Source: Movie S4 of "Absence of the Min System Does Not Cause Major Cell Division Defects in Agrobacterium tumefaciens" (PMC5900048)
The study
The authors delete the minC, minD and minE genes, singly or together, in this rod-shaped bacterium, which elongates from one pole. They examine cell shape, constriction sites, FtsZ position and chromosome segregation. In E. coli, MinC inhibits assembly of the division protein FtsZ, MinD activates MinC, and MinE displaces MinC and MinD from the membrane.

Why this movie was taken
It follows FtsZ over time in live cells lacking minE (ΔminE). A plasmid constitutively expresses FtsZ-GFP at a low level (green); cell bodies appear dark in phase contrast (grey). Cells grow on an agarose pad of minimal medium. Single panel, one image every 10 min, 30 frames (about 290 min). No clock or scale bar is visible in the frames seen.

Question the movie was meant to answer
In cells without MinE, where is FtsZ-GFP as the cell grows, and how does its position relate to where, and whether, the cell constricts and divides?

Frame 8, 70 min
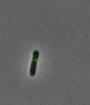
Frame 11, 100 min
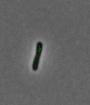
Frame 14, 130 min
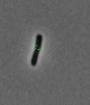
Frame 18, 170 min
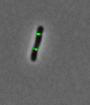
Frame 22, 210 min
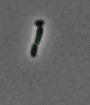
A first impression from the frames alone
One midcell FtsZ band is replaced by two bands roughly equally spaced on either side of it. Seen: FtsZ-GFP crosses the waist at 130 and 140 min. The waist band is gone at 150 min, when a broad upper zone and a weaker lower patch are present, and by 170 min both are sharp bands at about 22% and 67% of the length. Their midpoint is close to the abandoned band (about 46%). Known: in Bacillus subtilis sporulation a medial FtsZ ring can redeploy to both poles through helical intermediates. Inference: an uncommitted ring may have been split or expelled outward here, with the broad 150 min zone as a loose intermediate. The waist might have become locally inhibitory, for example through MinCD unchecked by MinE or through a nucleoid. Alternatively, the old ring disassembled and two independent sites won. The midcell band is weak and seen in only two images.

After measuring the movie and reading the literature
A weak midcell FtsZ band gives way
In one filmed bacterium lacking MinE, a faint band of the division protein FtsZ at the cell's middle disappears and two much stronger bands form on either side, but one flanking patch is already there before the middle band goes, so the images do not show one ring splitting in two.

What these movies cannot test comes first: nothing follows FtsZ subunits, Min proteins or DNA in this cell, and images are 10 min apart in one plane. Whether one ring became two is therefore untested. What can be tested is order, position and recurrence.

A cell without MinE must choose where to divide. In Movie S4 one such cell shows FtsZ-GFP faintly across its shallow waist, then builds two strong rings elsewhere, and both sites constrict. The first band is probably real: it lies 16 px from the old pole at 130 and 140 min, about 21 grey levels above the same place in the four preceding frames, which vary by at most 7, and it is gone at 150 min. The published GFP panel shows it too. Frames are not duplicated and edges stay sharp. Weaker signal and a phase waist were there earlier, so its onset is unclear.

Two parts of the description need correcting. The lower patch does not follow the loss of the waist band: at 140 min both are present, which meets part of the first reader's refuting condition, for one of two sites. And the symmetry depends on the ruler: as fractions of length the rings roughly straddle the old site, but measured from the old pole they lie 4.75 and 10.75 px from it, with only 3-4 px of growth.

The likeliest account, an inference, is that an uncommitted assembly dissolved while two other sites gathered FtsZ. The lower patch shifts toward the old site as it sharpens, unlike an expelled half-ring, and the waist excess is about a third of the lower ring's. In S3, weak peaks also vanish before a strong ring forms elsewhere. Against this, the upper zone was not clearly there beforehand and moves outward as it sharpens, which splitting would also give. In B. subtilis, FtsZ can split from a ring and migrate, or leave midcell for both poles at sporulation.

The count is one event in one cell: 1 of 2 two-ring movies, and 0 of 4 other movies clearly repeat it. S5 shows wandering weak signal before its two rings; S2 and wild-type S1 show no such replacement. The paper plots this cell and reports variable, multiple rings without, in the passages read, remarking on the lost band; Fig 6 has only single-time images. It is a modest single-cell case of known FtsZ ring instability. Fast z-stacks with tracked FtsZ in ΔminE and ΔminCDE would decide.

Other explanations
(a) Part of the midcell FtsZ split off and migrated outward as loose filaments. For: broad, two-peaked upper zone at frame 16 that moves outward as it sharpens; in B. subtilis noc mutants FtsZ splits from a ring and migrates as a spiral intermediate (PMC7858058). Against: weak source band, lower patch already present and moving inward, unequal old-pole distances, no subunit tracking. About 0.15; more plausible for the upper ring than for both.
(b) Coalescing of mobile FtsZ foci or condensates, known for A. tumefaciens FtsZ on overinduction (PMC13170164). For: scattered foci. Against: final structures are transverse bands and expression here is low. About 0.08.
(c) Midcell became inhibitory through MinCD or nucleoid. Could act upstream of the best explanation or (a), so it has no separate share. Untestable here. Fig 6B shows ΔminE cells with more than one FtsZ band, and the text says rings form over DNA, which weakens the nucleoid version.
(d) Focus, compression or display artefact. Against: transverse band in two consecutive frames and in the published GFP panel. For: one focal plane, compression, thresholding, pre-existing phase waist. About 0.07.

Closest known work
Nearest: PMC5900048 (source, opened): same cell and sequence plotted. Left as new: only the remark that the first band is lost before the two rings mature, and its measured positions.
PMC7858058 (opened): B. subtilis noc mutant; FtsZ splits from a pre-existing ring and moves as a spiral to the next midcell. Same idea of one ring feeding another; differs in organism, mutant and in its strong parent ring.
PMC6084994 (opened): summarises and cites Ben-Yehuda and Losick 2002 (not opened), midcell Z-ring moving to both poles on a spiral path at sporulation. Same one-to-two geometry; differs as a programmed event needing SpoIIE and raised ftsAZ.
PMC7078482 (opened): B. subtilis minD mutant; multiple rings compete for FtsZ, with simultaneous or offset divisions. Similar two-ring outcome; rings there persist.
PMC13170164 (opened): A. tumefaciens FtsZ foci migrate and coalesce over minutes in overinduced cells; no Min mutant, and merging rather than one-to-two.

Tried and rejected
Integrated band budget as a test of FtsZ conservation: fails, because the phase waist alone gives equal values in frames 12-13. Green-excess profiles alone: chroma blocks too coarse to place weak bands. S5 as a repeat: peaks too weak and wandering. S3 frame 17 in the kymograph is a segmentation failure and was ignored. S1 was judged by eye only because its cells touch.

